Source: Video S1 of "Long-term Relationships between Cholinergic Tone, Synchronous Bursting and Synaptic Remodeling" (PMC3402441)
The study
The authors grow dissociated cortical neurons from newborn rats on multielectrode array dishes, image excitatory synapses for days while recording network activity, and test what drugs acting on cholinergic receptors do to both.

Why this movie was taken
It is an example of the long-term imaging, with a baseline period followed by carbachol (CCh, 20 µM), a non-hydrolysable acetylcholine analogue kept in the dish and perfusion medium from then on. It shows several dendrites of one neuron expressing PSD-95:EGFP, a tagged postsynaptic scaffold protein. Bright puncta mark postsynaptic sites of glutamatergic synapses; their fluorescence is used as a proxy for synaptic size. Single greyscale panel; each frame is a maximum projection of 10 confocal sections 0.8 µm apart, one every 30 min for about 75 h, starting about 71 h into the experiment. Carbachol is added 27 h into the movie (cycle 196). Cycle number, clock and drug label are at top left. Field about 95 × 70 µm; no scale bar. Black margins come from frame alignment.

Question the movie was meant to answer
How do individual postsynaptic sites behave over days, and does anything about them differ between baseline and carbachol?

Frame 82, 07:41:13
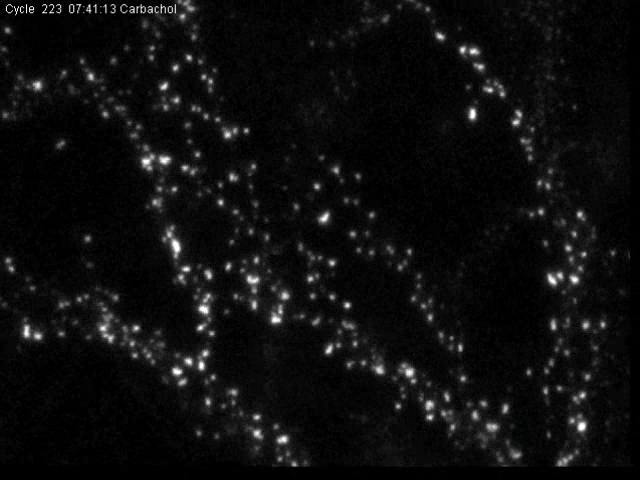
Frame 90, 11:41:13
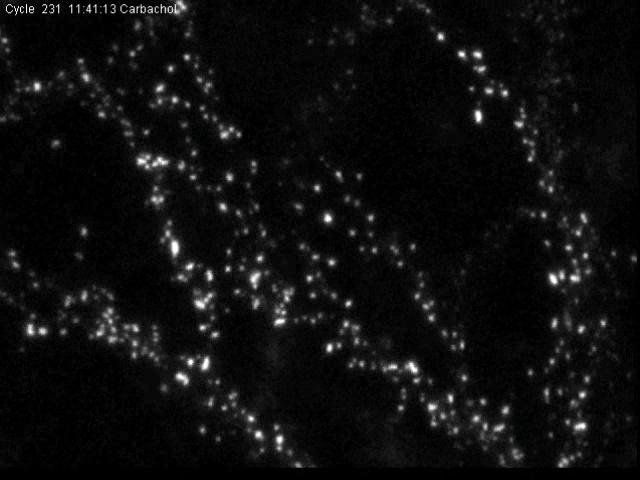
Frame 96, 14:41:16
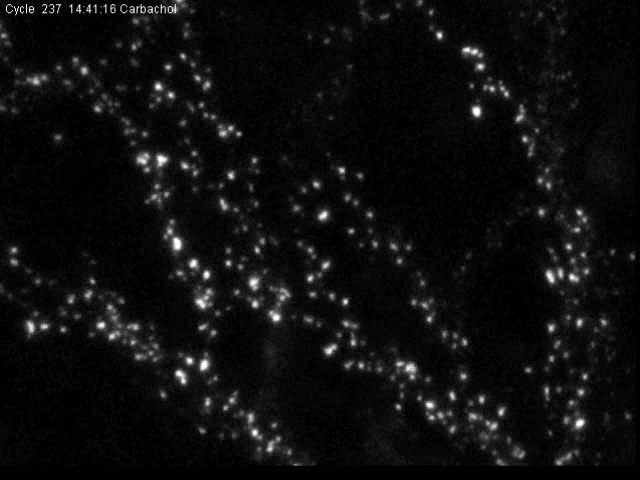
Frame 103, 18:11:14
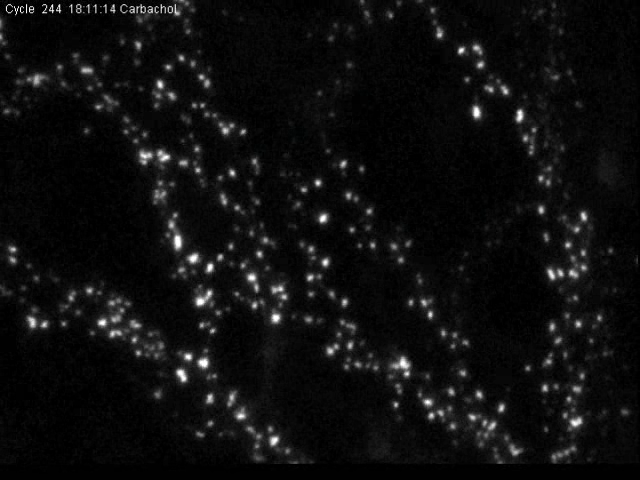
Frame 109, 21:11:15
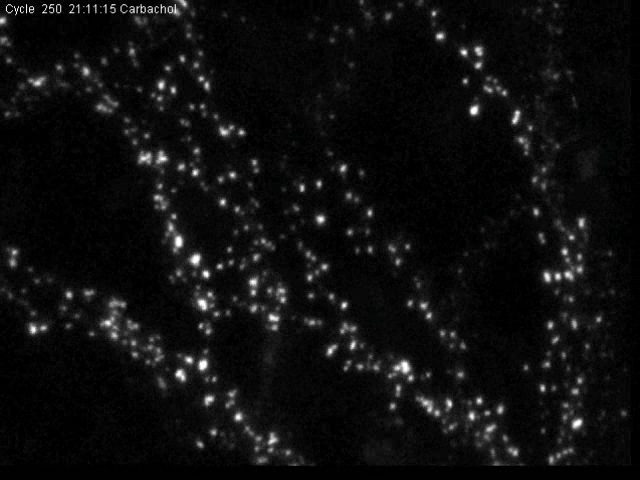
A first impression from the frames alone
A new faint punctum appears where an earlier one stood about a day before. A faint punctum held a place in this gap in frames 82-94 and then left it. The faint punctum that appears in the last hour lies, as far as the contact sheets allow, at nearly the same place, about 27 h later. Faint puncta also lay in this area at baseline. Reuse of one spot would suggest a fixed partner, for example an unlabelled axon or thin process repeatedly contacted by a protrusion, or a persistent process moving in and out of depth. Alignment error and the single late appearance limit confidence.

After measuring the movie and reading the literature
A synapse marker re-extends along the same path
In one gap of one neuron, a dot of synapse scaffold protein crept several micrometres away from a dendrite over about 13 hours and snapped back, and about a day later a second dot moved out along nearly the same line, which fits a protrusion extending again better than one fixed spot being reused.

What cannot be tested comes first: the film has no membrane fill, no presynaptic label and no independent repeat, so protrusion and partner are both inferred. The claim covers 2 bright and 2 weak outward runs in one gap of one neuron.

The first reader saw a dot in the gap in frames 82-94 and another in the last hour, and suggested that a fixed partner's place was reused. Both dots are real; neither stands still.

The early dot appears near the lower dendrite at frame 66, moves outward some 31 px (4.6 um) in 13.5 h and brightens from 640 to 5,620 flux units. Between frames 93 and 94 the tip vanishes and a dot of 5,168 units lies 46 px (6.9 um) nearer the dendrite, where none was before. Sharpness is steady, so withdrawal is the likelier reading, though the dot's flux then varies between 3,134 and 4,103. Weak excursions follow at frames 115-121 and 137-138. At frame 146 a dot leaves the dendrite, and it is still moving outward when the film ends.

By the reader's own criterion exact reuse fails: the last position is 1-3.6 dot widths from where the early dot stood in frames 82-93. A shared line survives: 2 of 2 bright runs lie within 4.6 px sideways of each other with global registration and 7.3 px in the dendrite's frame. At the main setting 11 of 12 late off-dendrite detections fall in one 10-px band; over 12 settings 10/10 to 16/20. These come from only three excursions, and two runs within 10 px would happen by chance 17% of the time.

A check made at this stage went against part of my reading. The late dot came from a cluster 1.5-3 um along the dendrite from where the early one withdrew. A single shared base is therefore not shown. That fits a guide or coincidence somewhat better than before, so I lowered the leading explanation to 55%. No guiding fibre is visible, and another site below the same dendrite also has recurring dots.

The source text I read and the figures viewed, including Figs 2 and 3 of this experiment, do not plot position. Motile, scaffold-bearing filopodia are known, as are hotspots of spine turnover. What is left as new is one apparent 6.9-um withdrawal and a second run along its line. A membrane fill with a presynaptic label would decide.

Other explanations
1. Fixed external track or partner (unlabelled axon or glial process) guiding the tip: about 25%. For: the late dot converged on the corridor from a different start. Against: no dwell point in 2 of 2 bright runs; the only faint line in averaged frames crosses the lower left of the gap diagonally, not along the corridor. Not testable without labels.

2. Chance reuse by unrelated protrusions: about 14%. For: P = 0.17 for two runs within 10 px; different starting places; a second off-dendrite site with recurring faint dots below the same dendrite. Against: 3 of 3 late excursions fall in one 10-px band at the main setting, with 1 stray detection.

3. A persistent process moving in and out of depth: about 5%. For: 10 sections only; baseline dots fade by frames 59-63; unsteady flux in frames 95-97. Against: stepwise sideways movement, little change in FWHM, steady sharpness of field and lower dendrite in frames 93-98 and 145-149.

4. Alignment, repeated-frame or compression artefact: about 1%. Point-like dots in successive frames moving against near-stationary neighbours, also in Video S2.

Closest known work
Nearest: PMC3049770 (opened, passages and one block). Dendritic filopodia constantly protrude and retract while probing axons; it cites work in which retraction halts at a PSD-95 punctum and PSD-95-containing filopodia are more stable. Same: motile protrusions carrying scaffold. Left as new: 1 apparent withdrawal of a bright PSD-95 dot over 6.9 um, and a second run along the same line a day later, in one gap.

PMC5789055 (opened, passages): in vivo hotspots where new spines cluster near earlier turnover. Same: local recurrence. Differs: dendritic stretches in mouse cortex, not one path.

PMC3197663 (opened, passages): unstable spines sharing a labelled bouton retract over hours. Differs: presynaptic label; no re-extension in the passages read.

PMC2693930 (opened, keyword search only): same laboratory and method; nothing on recurrent excursions found.

Abstracts only: PMC3788765, PMC3656002. Recalled, not found by search: repeated inhibitory synapse assembly at persistent sites; a lead only.

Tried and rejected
Exact reuse of one spot: not supported for frames 82-93 versus 149 (1-3.6 punctum widths). My own earlier claim of one shared base: tested at this check and not supported (late start x 101-108, early withdrawal x 86-92). Constant flux through the withdrawal: holds for frames 93-94 only. Fading or focus loss as the cause of departure: not favoured. Repeated frames: none. Clustering as a threshold effect: 12 settings give 10/10 to 16/20 in band, but only 3 late excursions. Uniqueness of the place: weakened by another recurring site. Guiding fibre: not seen. Carbachol effect: not tested.

